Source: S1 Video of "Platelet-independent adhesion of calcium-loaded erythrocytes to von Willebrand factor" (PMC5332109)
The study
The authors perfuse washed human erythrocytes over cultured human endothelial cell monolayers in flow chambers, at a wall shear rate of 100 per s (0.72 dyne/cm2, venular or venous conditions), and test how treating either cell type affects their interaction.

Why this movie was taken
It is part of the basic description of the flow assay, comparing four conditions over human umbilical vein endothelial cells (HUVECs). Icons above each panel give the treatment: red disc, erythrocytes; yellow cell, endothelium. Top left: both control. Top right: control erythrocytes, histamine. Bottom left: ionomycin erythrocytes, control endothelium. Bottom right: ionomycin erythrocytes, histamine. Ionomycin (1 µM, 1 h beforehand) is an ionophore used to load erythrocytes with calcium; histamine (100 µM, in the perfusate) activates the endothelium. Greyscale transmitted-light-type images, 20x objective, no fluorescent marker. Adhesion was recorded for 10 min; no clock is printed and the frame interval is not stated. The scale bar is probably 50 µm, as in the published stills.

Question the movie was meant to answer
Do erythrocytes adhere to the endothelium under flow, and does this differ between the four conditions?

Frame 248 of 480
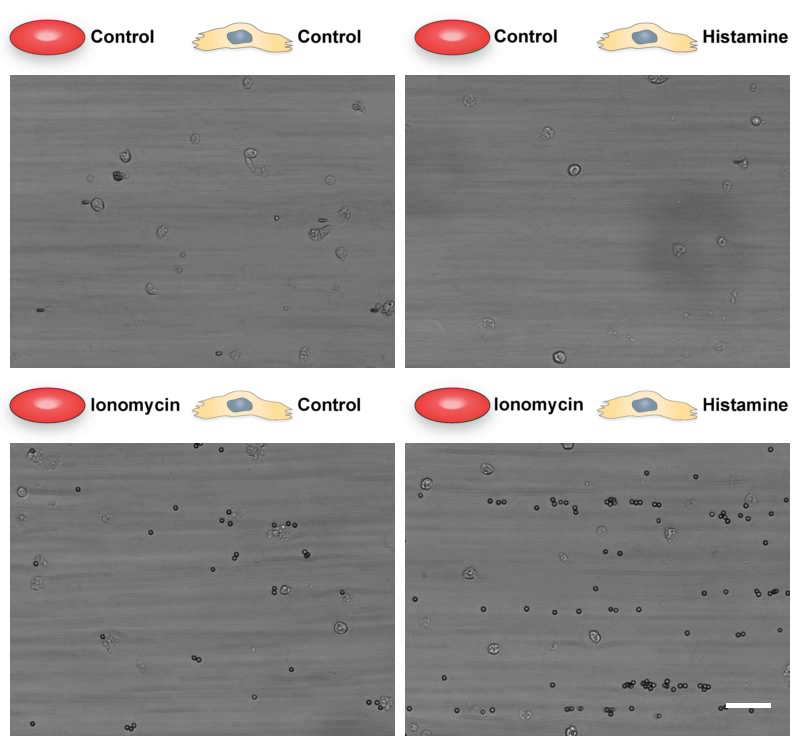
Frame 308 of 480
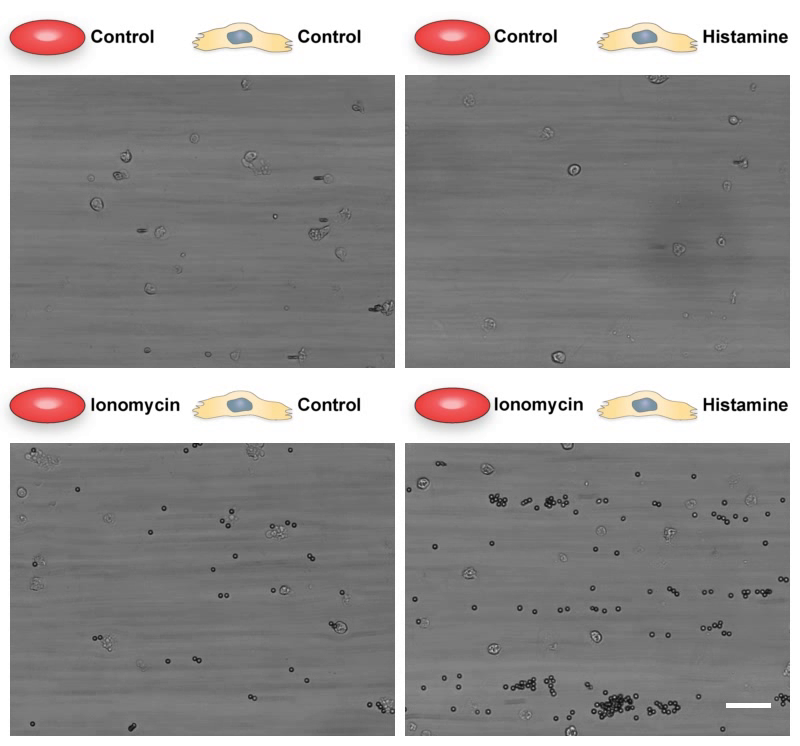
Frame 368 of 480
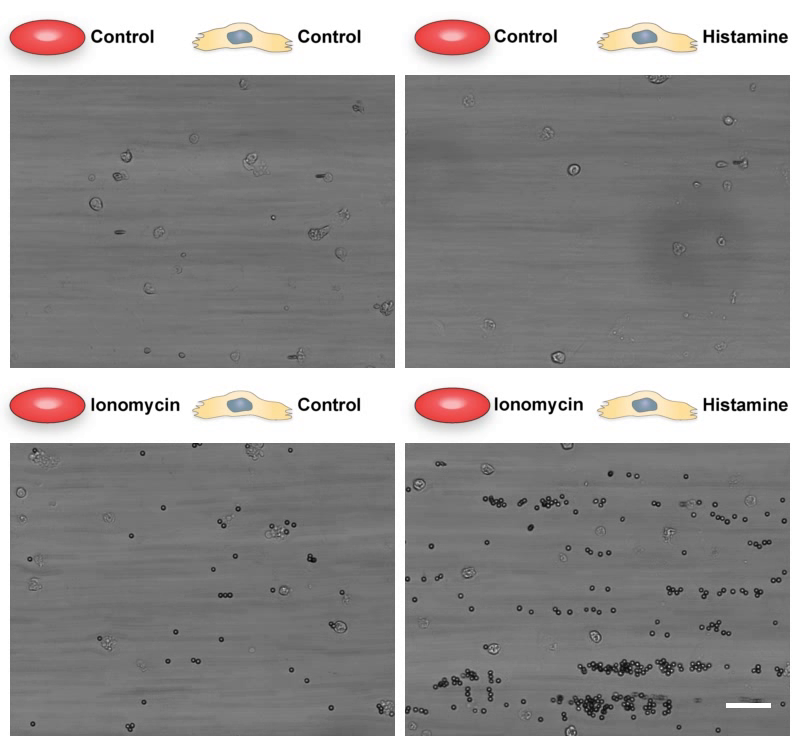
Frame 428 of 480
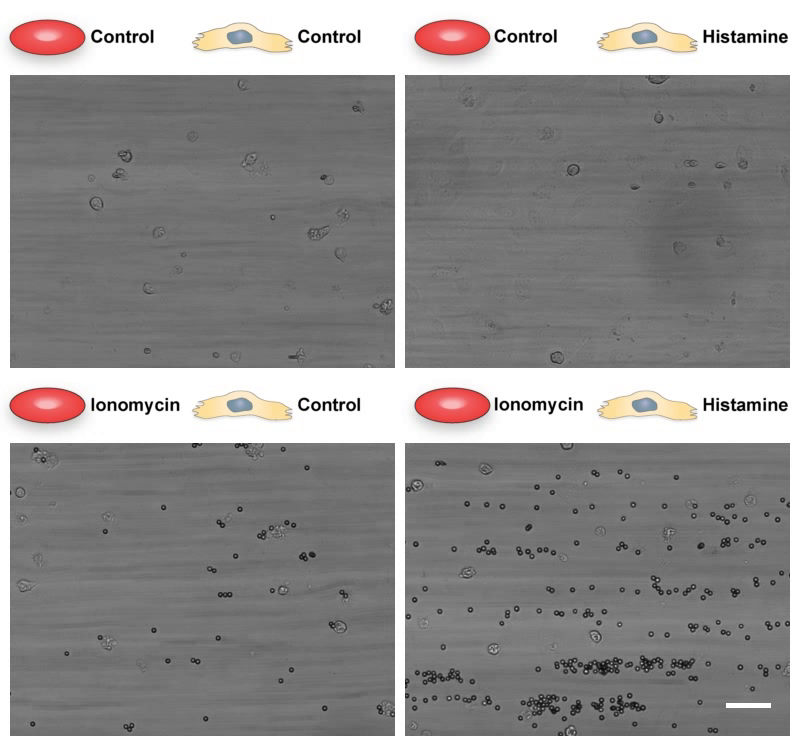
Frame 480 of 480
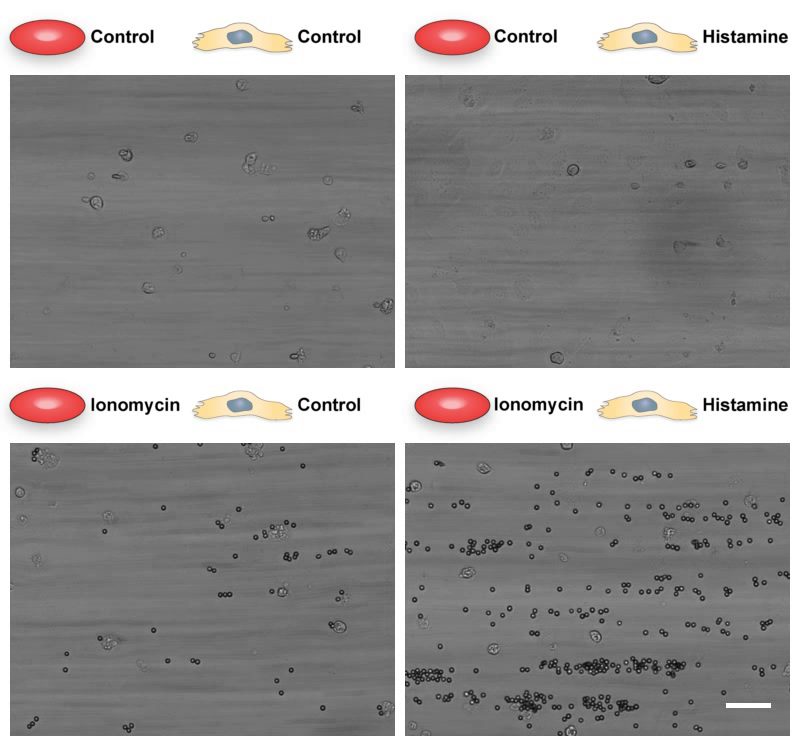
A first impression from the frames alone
Separate erythrocytes slip downstream in lockstep, as if carried by one shared strand. In frames: after the upper cluster slides away, three spaced cells over about 45 µm move about 30 µm downstream while keeping nearly constant spacing, and a neighbouring row stays still. Cells of this row also become pale together at times. Inference: independent bonds breaking and re-forming should scramble the spacing, so a common slipping or stretching tether is more likely. Released von Willebrand factor is known to form strings under flow, but nothing is labelled here. String mechanics could then set when cells release, as well as bond strength per cell.

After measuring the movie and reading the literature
Red cells in a row slip together
Six separate red blood cells stuck in one row on activated vessel-lining cells slid and jumped at the same moments over about a third of a millimetre, while cells fixed in and beside the row stayed still, as if the six were held by one strand.

What could not be tested comes first. Nothing is labelled in this panel, there is no movie with von Willebrand factor (VWF) removed, and one donor and one field are shown. The one movie with labelled VWF (S2 Video) showed no clear slip, although it has few cells per row and was judged by eye. The strand's identity and any effect on cell release are therefore not shown.

The motion itself is real. In frames 384-415, 6 of 6 tracked mobile cells of one row, spread over about 315 µm, moved 31-40 µm downstream with step correlations of 0.88-0.99, against at most 0.39 in shifted controls. At frame 395-396 all six jumped 8-10 px. Three static cells in or beside the row moved 0.02-0.03 px per frame, and 9 of 9 cells in the adjacent row stayed. Drift and splices are excluded. It is not unique: 33 of 179 mobile tracks fall into six correlated groups, against none in 30 shifted nulls. Nor is it general: only 112 of 998 same-lane pairs exceeded r = 0.7.

A flow disturbance may have contributed. At frame 396, 9 of 19 tracks in two distant lanes also stepped, while four other lanes showed none; at frame 416 none of 86 tracks outside the row did. Independent bonds responding to a pulse would not leave still cells inside the row, so a shared strand remains best for this row (about 0.9).

Elasticity is less certain. Once, at 391-393, all six sprang upstream, more at the downstream end, and net displacement rose downstream. But 9 of 59 cells elsewhere also moved upstream, three of 13 larger steps had the opposite gradient, the downstream pair drew closer, and motion at 384-386 was mixed. Paling together was seen in one frame, in 4 of 4 detected cells, with static cells unchanged.

The ionomycin-only panel had 0 of 12 strongly correlated same-row pairs and the other controls had no pairs, so absence without histamine is weakly tested.

The source paper shows rows on VWF strings, beads in the same rows, and loss after ADAMTS13 or VWF knockdown, which makes VWF the likely strand. It does not, in the text and figures opened, describe shared motion. The nearest other paper opened reports VWF strands detaching whole. What is new is the tracked collective slip: a modest extension of known string adhesion. Tracking with labelled VWF, and with partial ADAMTS13 cleavage, would decide.

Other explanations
(a) Stage drift, splice, dropped frames: excluded by static cells (rms 0.02-0.03 px) and 9 of 9 still neighbours; <1%.
(b) Flow pulse on independently bound cells: 9 of 19 tracks in two other lanes stepped at 396, and lane means correlate up to 0.39, so a pulse may trigger or load several strands. It does not explain 0 of 86 elsewhere at 416, nor still cells inside the row; about 5% as sole cause.
(c) Independent rolling at similar speed: excluded for this row by shift null; about 1%.
(d) Cell contact: the six were spaced 11-119 px apart at the start, so contact cannot join them; possible in clumps; about 1%.
(e) Moving endothelium: static cells inside the row argue against it; about 1%.
(f) Two or more strands, or partly overlapping strands: correlation is highest (0.93-0.99) among the four upstream cells and 0.96 in the downstream pair; not excluded.
(g) Strand of another material (membrane tether, DNA, fibrin): not excluded; no label; about 15-20% given a strand.
(h) Focus change: static cells kept contrast at 418, so not global; motion blur of the row is not excluded for that one frame.

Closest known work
Nearest opened: PMC5332109 (source): erythrocytes aligned on VWF strings, loss after ADAMTS13 or VWF knockdown; same system. New here: tracked collective slip of 6 cells, and 6 correlated groups.
PMC4522708 (opened at search terms): VWF strands lift, form fibres, and detach as intact strands in microvessels; platelet drag may open the ADAMTS13 site. Same idea of a strand as a unit; no lockstep cell tracking in the passages seen.
PMC6053440 (opened at search terms): stressed erythrocytes on endothelial VWF strings; counts and images, no shared motion in the passages seen.
PMC8652131, PMC6443961 (opened at search terms): VWF strings catching platelets or pneumococci; no lockstep in the passages seen.
PMC5567343 (abstract only): reversible single-molecule VWF extension.
Search limits: 8 searches of open titles and abstracts; platelet-string papers outside PMC were not checked.

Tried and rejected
The first tracker broke at jumps and the second merged cells E and F; replaced by one-to-one assignment. My draft's claim that rows step only at their own times failed: two other lanes partly stepped at 396. Repeated row-wide paling and repeated recoil were not found: one event each. Lane-mean correlations are mostly but not all near zero. In frames 230-360, 21 of 298 same-lane and 21 of 3,743 other-lane pairs had r > 0.7, so some high r arises without a shared row. Panel tracking loses jumps over 7 px; r may be underestimated. Frame interval not stated, so no speeds given.

